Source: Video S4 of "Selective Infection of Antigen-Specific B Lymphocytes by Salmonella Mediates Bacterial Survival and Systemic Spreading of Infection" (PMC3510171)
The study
The authors let primary human B cells from blood take up Salmonella typhimurium through the B cell receptor, then study what becomes of the bacteria and of the cells carrying them, using live imaging, flow cytometry and mouse infections.

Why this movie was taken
To follow B cells containing bacteria over many hours in co-culture. The B cells had taken up GFP-expressing Salmonella coated with antibodies that bind the B cell receptor, and were placed on a monolayer of mouse NIH3T3 fibroblasts expressing human CD40L. Single panel: widefield fluorescence at 37°C, with the GFP signal (green, the bacteria) projected on the transmission image (grey, all cells). The B cells themselves carry no fluorescent label. Arrows, where present, point to the B cell. One image every 30 min, total about 15 h; no clock or scale bar is visible in the first and last frames.

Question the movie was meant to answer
How do B cells carrying Salmonella behave on the fibroblast monolayer over time, and where are the bacteria relative to the B cell?

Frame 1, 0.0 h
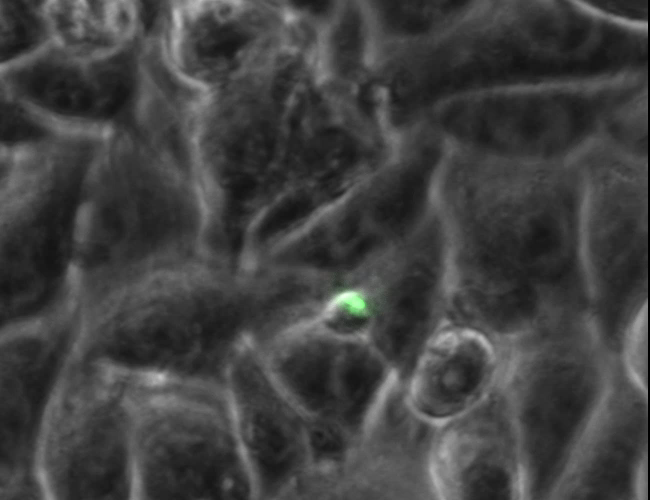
A human B cell that has captured Salmonella is sitting on a living feeder layer that stands in for T cell help. The antibodies coating the bacteria bind the B cell receptor, whose crosslinking triggers actin-driven engulfment, so a cell that normally takes up small antigens can swallow a whole bacterium. In other infected cells, Salmonella can persist inside a membrane-bound vacuole. The fibroblasts display human CD40L, which engages CD40 on B cells and supports their survival, activation and adhesion. The experiment asks whether the B cell lives, moves or divides with its cargo, and whether it keeps, destroys or releases the bacteria.

At the start, the fibroblasts form a nearly confluent sheet of broad, flattened cells, and the B cell is the small, compact, rounded body lodged near their borders. GFP is concentrated on one side of it, leaving the rest dark. Such an off-centre position would fit a lymphocyte whose large nucleus leaves little cytoplasm, and the patch may hold several bacteria. Widefield projection cannot separate internalised from surface-bound bacteria, or show whether the B cell lies on or under a fibroblast. No GFP is evident elsewhere, so the fibroblasts show no sign of infection yet. The larger, bright-rimmed round cell nearby carries no GFP; it may be a rounded fibroblast.

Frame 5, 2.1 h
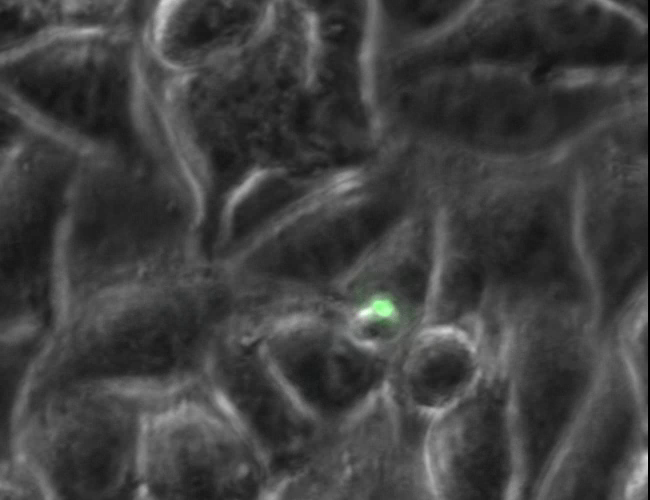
The B cell keeps its bacterial cargo while staying loosely anchored to the feeder layer. It remains small, rounded and intact, and moves less than about one cell diameter, toward the unlabelled round cell. It probes its surroundings rather than migrating away, probably because CD40L and adhesion molecules on the fibroblasts hold it there.

The GFP changes sides repeatedly, from one flank to another and back, but always stays at the B cell's edge. Either the whole cell is turning or its cytoplasm is carrying the bacteria around the nucleus; images 30 min apart cannot tell these apart. At 0.5 and 1.6 h the signal narrows to a short rod, so the patch is probably one bacterium or a tight pair, fewer than I first suggested, seen from changing angles or focus.

The GFP neither spreads nor clearly grows, arguing against rapid bacterial multiplication so far. Its persistence does not prove the bacteria are alive, since GFP is stable. No fibroblast has acquired signal.

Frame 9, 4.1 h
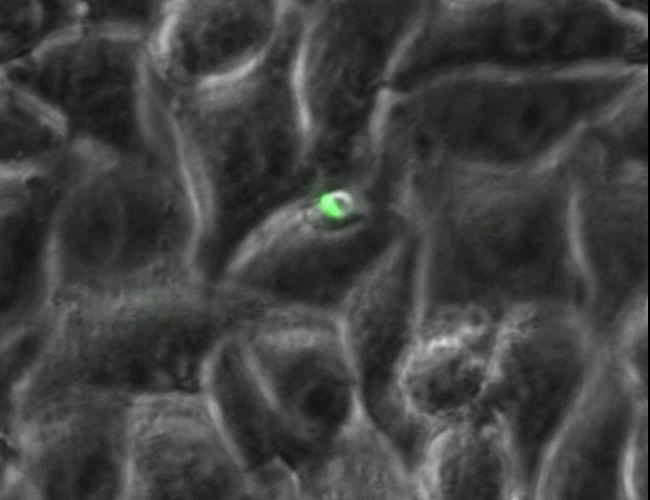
The B cell has switched from staying put to roaming the feeder layer with its bacteria. It first presses against the rounded unlabelled cell (2.6 h), the GFP then appears on that cell's far side (3.1 h), and over the next hour it moves up and across to another fibroblast, covering about two to three B cell diameters per half hour. My earlier picture of an anchored cell described only a pause. Activated lymphocytes crawl by actin-driven protrusion and myosin contraction; carrying Salmonella evidently does not prevent this.

At 3.6 h the GFP is blurred and no B cell outline surrounds it. The B cell may have flattened or slipped beneath a fibroblast; brief release of the bacteria is possible. A refractile cell with GFP at its side at 4.1 h favours carriage by the same B cell, without proving internalisation. The signal remains compact, with no clear bacterial expansion or spread to fibroblasts.

The rounded neighbour has become granular and irregular, perhaps dying or respreading after division.

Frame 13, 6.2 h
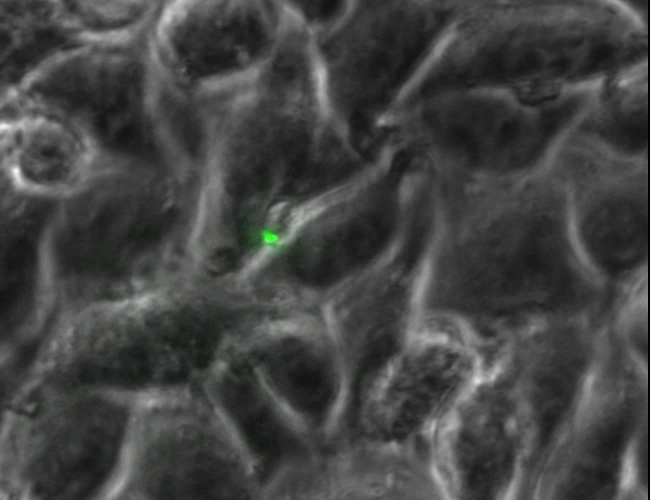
The B cell crawls along a fibroblast border and then pauses again, so its motility is stop-and-go. It stays near one end of this border until 4.7 h, slides about two cell diameters along it by 5.2 h, then shifts only slightly. The border may act as an adhesive track or physical guide, with CD40L contacts probably helping to hold the cell between runs.

At 5.7 h the B cell seems flatter and ruffled, with the bacteria at its outer edge; by 6.2 h it looks smaller and more compact against the fibroblast. These changes suggest cycles of protrusion and contraction, although its outline is hard to separate from the border.

At 4.7 h the GFP resolves into two end-to-end lobes, fitting two bacteria or one dividing. It is a single compact spot afterwards, so sustained multiplication is not supported. The bacteria travel with the B cell, and no fibroblast gains a discrete GFP spot, including the still-granular neighbour. A faint diffuse glow does appear over fibroblasts on the side of the field toward which the B cell is heading. It is detectable there from about 4 h, before the B cell arrives, so this B cell's bacteria are an unlikely source.

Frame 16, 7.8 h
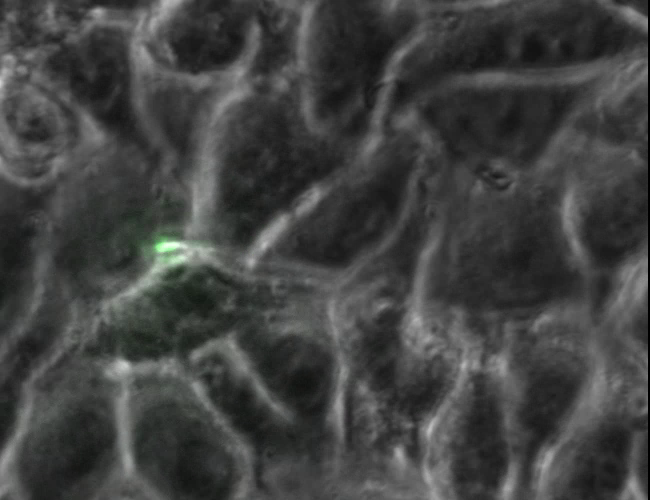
The B cell leaves the fibroblast border, crawls to a nearby junction between feeder cells and slows there. It covers roughly one to one and a half of its diameters by 6.7 h, then progressively less. At 6.7 and especially 7.2 h its rounded body is visible beside the GFP, strengthening the case that this cell still carries the bacteria. The GFP lies on its forward side. Crawling lymphocytes often keep lysosomes and other organelles behind the nucleus, so this may reflect turning, polarisation toward the fibroblast contact, or surface-held bacteria.

By 7.8 h the B cell's round outline is lost along the fibroblast edge, while the GFP becomes an elongated streak with a fainter parallel band. The B cell has probably flattened or squeezed into the junction, spreading two or more bacteria apart; refraction at the bright edge could also produce the second band. Release cannot be excluded. The haze over the adjacent fibroblasts has at least doubled since 6.2 h and covers several cells without spots or a clear outline. It may be out-of-focus light from GFP bacteria elsewhere or rising autofluorescence, so it neither shows nor rules out infection of these fibroblasts.

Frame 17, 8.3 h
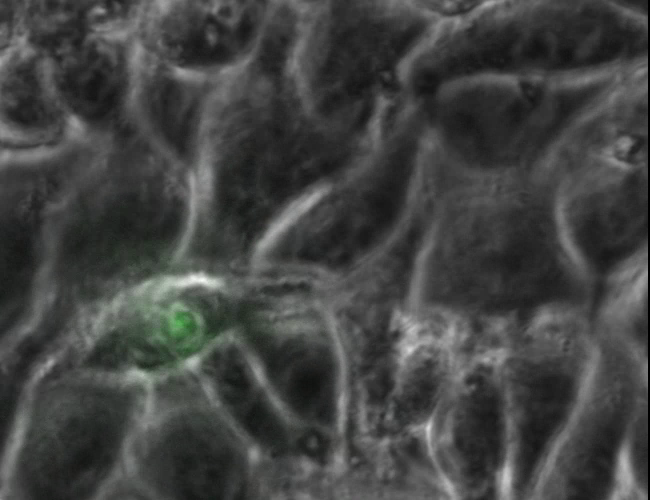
The B cell leaves the junction with its bacteria and moves onto, or possibly under, the adjacent fibroblast. The GFP shifts about one and a half to two B cell diameters in this half hour, so the slowing at 7.8 h was another pause. A rounded outline now surrounds the signal, which fits a B cell that has rounded up again after squeezing through the border. No GFP remains at the junction, which argues against the bacteria having been shed there.

The signal is broader, dimmer and nearer the centre of the cell, with concentric rings that indicate defocus. The B cell has therefore probably changed height, most simply by climbing onto the fibroblast. Bacterial multiplication or GFP leaking from lysed bacteria could also broaden the signal, but neither is needed to explain it. The bacteria could lie inside, above or below the cell. The fibroblast's border has become more arched, perhaps through its own remodelling; the glow over it does not show infection.

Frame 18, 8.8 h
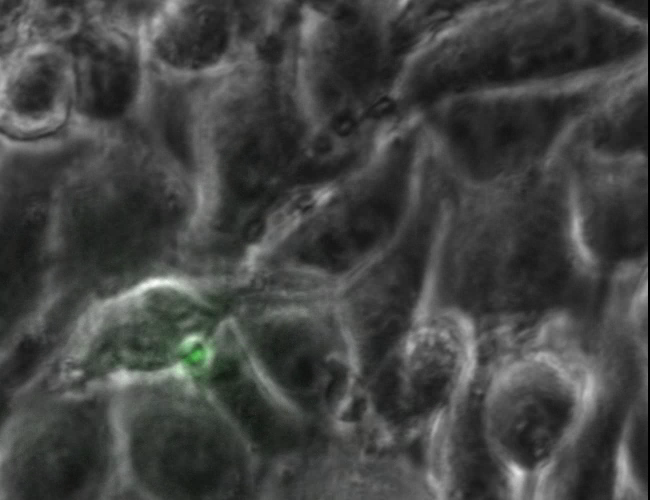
The B cell slows again and settles at the lower edge of the arched fibroblast, where several feeder cells meet. Its bacteria shift by less than one B cell diameter, so this is another pause in its stop-and-go crawling, probably helped by adhesion and CD40L contacts at the borders. The GFP tightens from a diffuse patch into a compact, bright spot within a small refractile rim. This supports a change of height rather than bacterial multiplication or GFP leakage at 8.3 h. The rim may be the contracted B cell or only a halo around the bacteria, so internalisation remains unproven. No separate GFP spot is left behind.

The feeder layer is also changing: on the opposite side of the field, a fibroblast that was flattened among its neighbours is now round and bright-rimmed. Mitotic rounding is likely, though no chromosomes or division are visible, and stress or detachment could look similar. It carries no GFP, so infection is not an evident cause.

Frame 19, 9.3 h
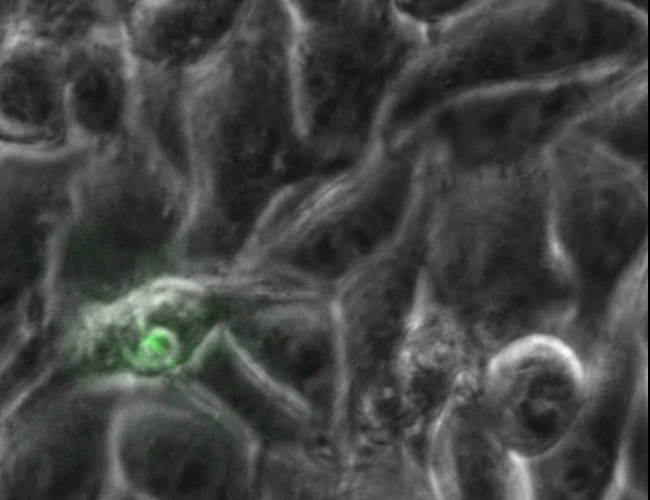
The B cell keeps its bacteria as it leaves the meeting point of several feeder cells and moves about one of its own diameters back along the arched fibroblast. This is slower than its earlier runs and looks like local exploration, probably with adhesion and CD40L contacts limiting its departure. A more complete rounded rim now encloses the GFP, which makes it more likely that the rim at 8.8 h was the B cell itself rather than a halo. The bacteria lie well within this outline, as expected if internalised, but bacteria above or below the cell would look the same. The signal is slightly broader and uneven, which fits a few bacteria or a focus change and does not establish growth.

The host fibroblast's smooth edge has become rough and granular, perhaps through membrane ruffling or stress, but no separate GFP spot suggests bacterial transfer. Across the field, the unlabelled fibroblast rounds further, with no cleavage furrow; mitosis remains possible but unproven.

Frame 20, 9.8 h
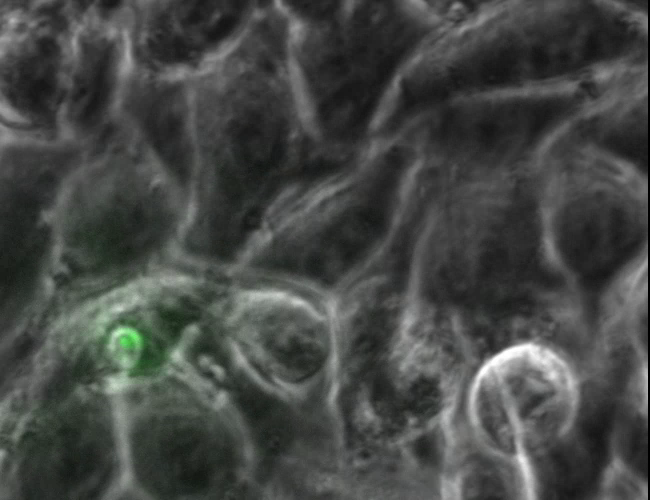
The B cell creeps on along the arched fibroblast with its bacteria, covering only about half of its own diameter in the same direction as in the last interval. Part of even this shift may be the feeder cells deforming beneath it. It is now nearly stationary, as expected if adhesion to the feeder cell restrains it. The GFP again sits within a small bright rim and is about the same size as at 9.3 h but somewhat brighter, which fits a small change of focus or orientation and gives no sign of growth. A faint glow lies on the trailing side. It could be out-of-focus light, a flattened part of the B cell or leaked GFP, but without a discrete spot it does not show bacterial transfer.

The fibroblast's rough edge has softened, making ruffling likelier than lasting damage. Its neighbour has rounded into an oval and left small blebs or retraction remnants, probably entering mitosis, though stress is possible. The earlier rounded cell remains undivided: the line across it continues beyond its outline, so it is a neighbouring cell border or process rather than a furrow.

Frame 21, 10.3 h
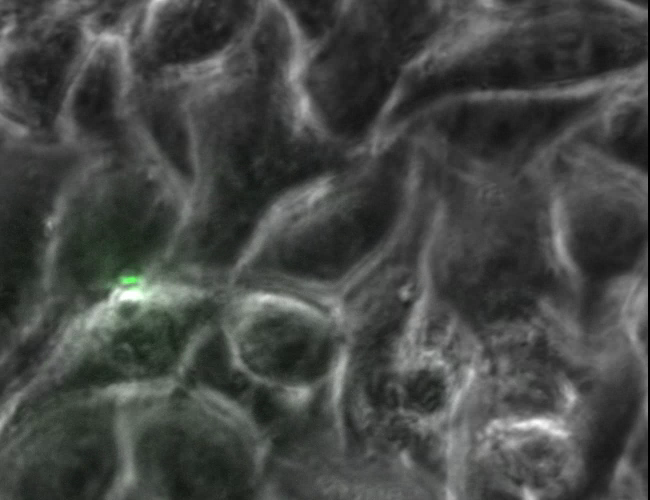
The B cell speeds up and carries its bacteria across the arched fibroblast to its opposite border, a little more than one of its own diameters away, so the slow crawling at 9.3 and 9.8 h was another temporary phase. The GFP appears as a short bar on the forward side of a small, very bright body, probably the B cell contracted against the border. The bar fits one bacterium or a tight pair, but glare from the body can hide any GFP overlying it. The apparent narrowing, and the look of bacteria at or just outside the body, are therefore weak evidence about bacterial number or internalisation. Only diffuse haze remains behind, with no sign of bacteria left in the fibroblast.

Across the field, the rounded fibroblast loses its smooth outline and becomes a granular area with a bright curved edge. It may be respreading after division, with that edge between two daughters, but collapse or death is possible. The other fibroblast remains rounded, undivided and without GFP.

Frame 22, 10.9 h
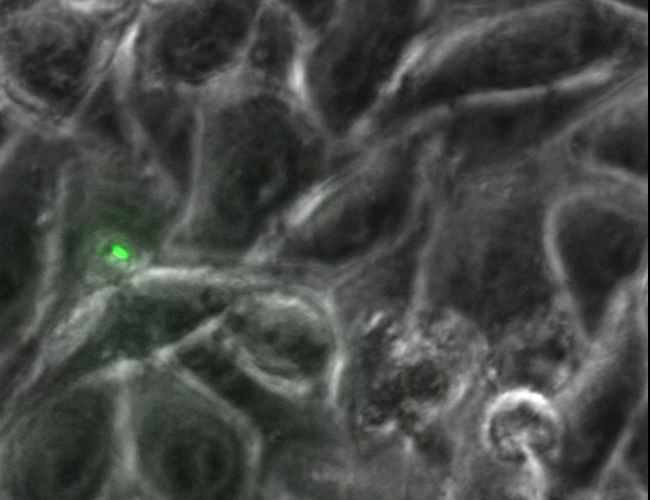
The B cell has carried its bacteria over the fibroblast border and about one of its own diameters onto the neighbouring feeder cell, so the border was a crossing point rather than a lasting anchor. The very bright body left the border along with the GFP, which supports its being the contracted B cell. A fainter, rounded halo now surrounds the signal, as if the cell has relaxed and flattened, although defocus rings blur its outline. The bacteria again look central, so their peripheral position at 10.3 h is weak evidence against internalisation. The GFP is a short, plump rod, consistent with one bacterium or a tight pair, and no spot stays behind.

Across the field, the granular fibroblast has contracted into a rough, bright-rimmed ball, and debris-like texture fills the area beside it. This makes death or detachment likelier than the respreading after division I suggested. The other rounded fibroblast is losing its smooth outline without a visible furrow, perhaps respreading. Neither carries GFP, so bacterial infection is not an evident cause.

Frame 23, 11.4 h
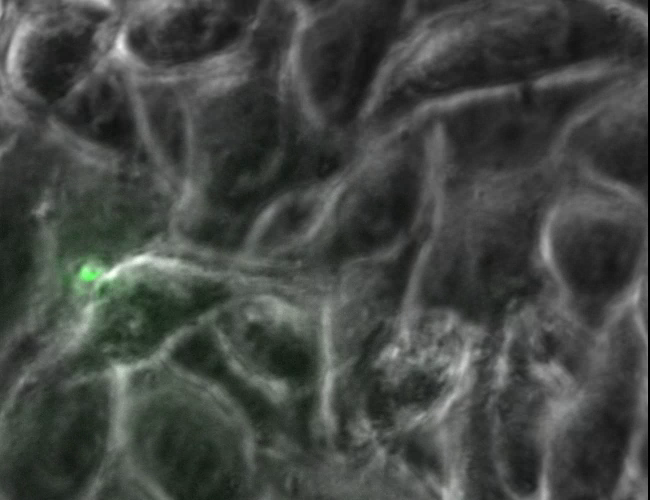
The B cell turns and carries its bacteria along the outer edge of the arched fibroblast, less than one of its own diameters from its last position. It is touching the border it had just crossed, so it has not left this feeder cell; adhesion and CD40L contacts probably keep drawing it back. The rounded halo seen at 10.9 h is gone, and the B cell's outline now merges with the fibroblast's corner, perhaps because it has flattened. The GFP is a bright spot with small lobes, fitting a tight cluster or a change of focus. It does not show sustained growth, and its location inside the B cell remains unproven. The haze over the fibroblast has no discrete spot, so transfer is not evident.

Across the field, the bright-rimmed ball has vanished, leaving elongated cell edges. It may have respread or detached, so my leaning toward death was too strong. The granular area beside it persists, while the oval fibroblast near the B cell continues to flatten, without a visible division.

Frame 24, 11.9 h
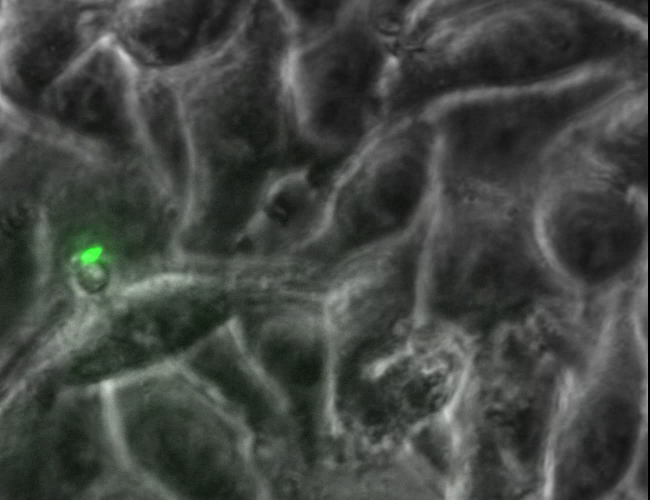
The B cell pauses beside the arched fibroblast with its bacteria and rounds up, so the outline lost at 11.4 h probably reflected flattening or focus rather than death. A small, dark-rimmed body of lymphocyte size now sits almost where the GFP was, and the GFP has moved about half a cell diameter to its far side, away from the fibroblast. The cell has therefore probably turned or repolarised more than it has travelled.

The GFP is a sharp, plump rod, which again fits one or two bacteria and not sustained growth; better focus may explain its brightness. It caps the B cell and projects beyond the visible rim. The bacteria could be in a thin protrusion the transmission image does not resolve, or held on the surface, so internalisation is still unproven.

The fibroblast has drawn its arched edge away from the B cell and become lower and longer, while its formerly oval neighbour has flattened back into the sheet, undivided. Neither has a discrete GFP spot.

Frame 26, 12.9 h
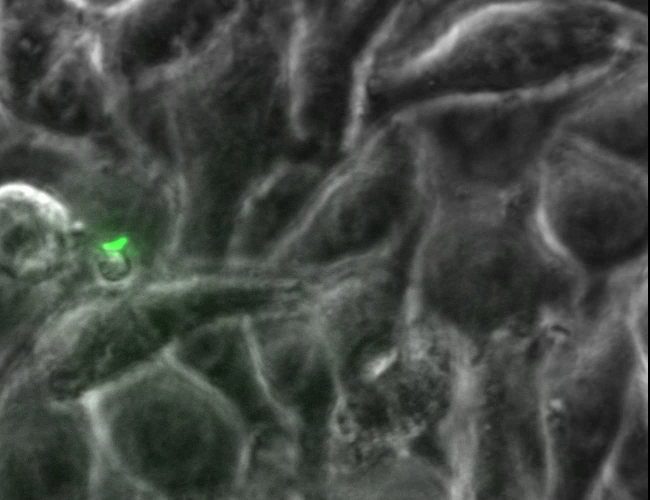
The B cell holds its bacteria on the same side for an hour, first pausing and then creeping less than half of its own diameter along the fibroblast. At 12.4 h it has barely moved, but its outline is irregular and bright against the fibroblast edge, probably from ruffling at the contact. By 12.9 h it is round again and slightly farther along. The GFP stays on the flank facing away from the fibroblast, unlike the early switching between flanks. Bacteria and cell therefore move as a unit, either inside a polarised cell or firmly bound to its surface. The GFP still projects beyond the visible rim, so internalisation is not shown.

The GFP changes from a plump rod into a slimmer, slightly bent, two-lobed bar of nearly the same length, fitting two bacteria end to end or one dividing. Better focus or tilt would also resolve such lobes, and the total signal does not rise, so growth is not supported.

A large, bright-rimmed round cell now sits beside the B cell, absent half an hour earlier. It is probably a fibroblast rounding for mitosis or under stress, or a detached one drifting in. It shows no GFP spot, so infection is not an evident cause.

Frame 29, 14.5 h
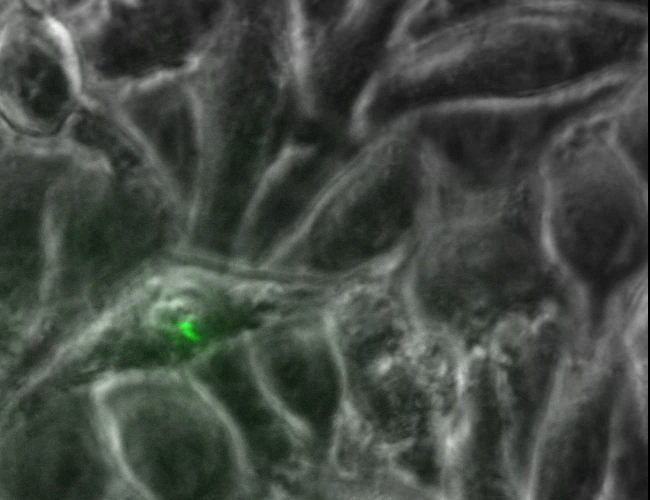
The B cell pauses for about an hour, then crawls onto, or possibly under, the fibroblast beside it with its bacteria. It barely moves at 13.4 h. By 14.0 h it has shifted only slightly, but the GFP has swung a quarter turn around it, so the cell has rotated or repolarised, and the steady orientation I noted at 12.9 h was temporary. At this moment the bacteria sit almost wholly beside the cell's compact rim. They may be in a tail or thin protrusion, attached to the surface, or released but still stuck to the cell.

By 14.5 h the B cell has moved roughly one and a half of its own diameters. The GFP travels about two, because it passes from the trailing to the leading side of the cell, another sign of turning. The crisp outline has become a ruffled, ringed patch, probably from spreading on the fibroblast and a change of height.

The GFP is now dimmer and kinked, like two rods at an angle, which fits a pair of bacteria. After 14.5 h there is no sustained multiplication or discrete spot left behind, though internalisation remains unproven.

The bright round cell beside the B cell is gone by 13.4 h, and another appears elsewhere and vanishes by 14.0 h. Such brief visits make drifting, loosely attached cells likelier than the mitotic rounding I favoured.

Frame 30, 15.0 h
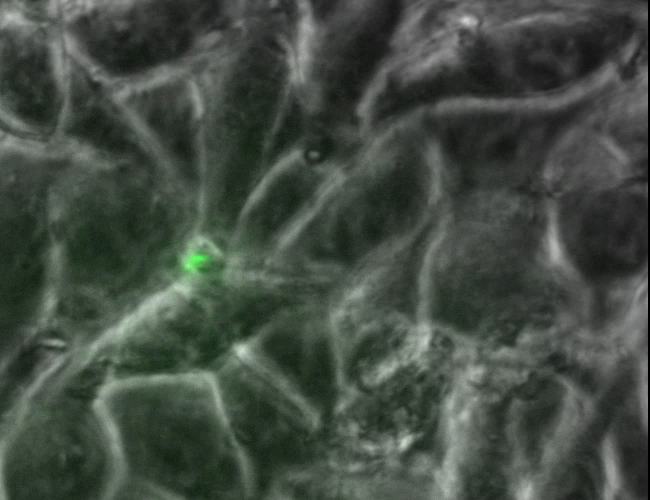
The B cell leaves the fibroblast's central area and crawls a little more than one of its own diameters to that cell's border, where several feeder cells meet. It has rounded up again, as a compact, bright-rimmed body in place of the ruffled patch, so the spreading at 14.5 h was reversible. Such junctions have been repeated stopping points, perhaps because they offer several adhesive and CD40L-bearing surfaces at once.

The bacteria travel with it and now lie toward its trailing side, having been on the forward side at 14.5 h. The B cell may have reversed direction without fully turning its contents. The GFP is an uneven, two-lobed patch of the same size as at 14.5 h, mostly within the rim. It is consistent with a pair or small cluster inside the cell, though bacteria above or below it would look the same.

The diffuse glow has spread over most of the feeder sheet and strengthened since its first appearance, so something besides this B cell's cargo is adding signal. Bacteria growing out of focus or outside the field, or autofluorescence, could do so.

Over 15 h the B cell appears to stay motile and intact, with no visible division, sustained bacterial multiplication or discrete GFP spot in a fibroblast. Whether the bacteria are alive remains untested.

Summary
The antibody-coated Salmonella engage the B cell receptor, a route known to trigger actin-driven uptake of anti-IgM-coated Salmonella in human B cells (PMC6425997), while CD40L on the fibroblasts supplies a survival and adhesion signal. Here one B cell carries a compact GFP cargo across the feeder layer for 15 h. It probes locally until about 2 h, then roams from 2.6 h, at up to about three of its own diameters per half hour. Later it alternates shorter runs with pauses: at a fibroblast junction (7.8 h), along the arched fibroblast (8.8-9.8 h), beside it after crossing its border (11.4-14.0 h), and at a junction again (15.0 h). Its outline changes between compact and spread, as expected of a crawling lymphocyte, but is lost in several frames. The GFP stays small, often like one or two rods, with no sustained growth. The B cell does not visibly divide. Some fibroblasts round up and flatten again, and one area stays granular, without discrete GFP spots. A diffuse glow appears over other fibroblasts from about 4 h and spreads; its source is unknown.

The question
The movie answers this partly. The B cell is motile, repeatedly returns to fibroblast borders and appears intact to the end; the shift in position between 0.0, 7.8, 9.8, 11.4 and 15.0 h shows the travel. The bacteria stay with it, off-centre at 0.0 h, central at 9.8 h, and projecting beyond the visible rim at 11.9-14.0 h, most clearly at 14.0 h. The rim around the GFP at 9.8 and 15.0 h fits intracellular bacteria, but the later position fits a protrusion, surface attachment or release onto the surface equally well. Widefield projection cannot separate these, and at 3.6, 7.8 and 11.4 h no separate B cell outline is clearly resolved. Continuous identity is inferred from images 30 min apart. Bacterial viability is untested, and this is one cell.

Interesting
1. The B cell often pauses where feeder cells meet (7.8, 8.8, 15.0 h). Junctions may concentrate CD40L and adhesion ligands, or simply obstruct crawling. Confidence is low to moderate. Track many cells at shorter intervals on fibroblasts with and without CD40L, and with integrin blockade.

2. The cargo does not clearly expand over 15 h: against dark surroundings its total signal is similar at 3.6 and 11.9 h. In another movie of this study, bacteria growing in a fibroblast enlarge the GFP area more than tenfold in 9 h. Earlier work found that Salmonella survives without replicating in primary human B cells (PMC2946406), but here it could also be dead and still fluorescent. Confidence is moderate for no large expansion, low for the cause. Use a GFP-dilution reporter, an inducible viability reporter and plating of sorted B cells, and image uninfected feeder cells to find the origin of the glow.

3. The GFP changes flank early (0.5-2.1 h), holds one side at 11.9-13.4 h, swings a quarter turn at 14.0 h and is on the leading side at 14.5 h. The whole cell may rotate, or a bacterial vacuole may move with the microtubule-organising centre. Confidence is moderate for repositioning, low for the mechanism. Use fast confocal imaging with membrane, centrosome and LAMP1 markers, with and without nocodazole, and add a bacterial antibody to the medium to reveal exposed bacteria.

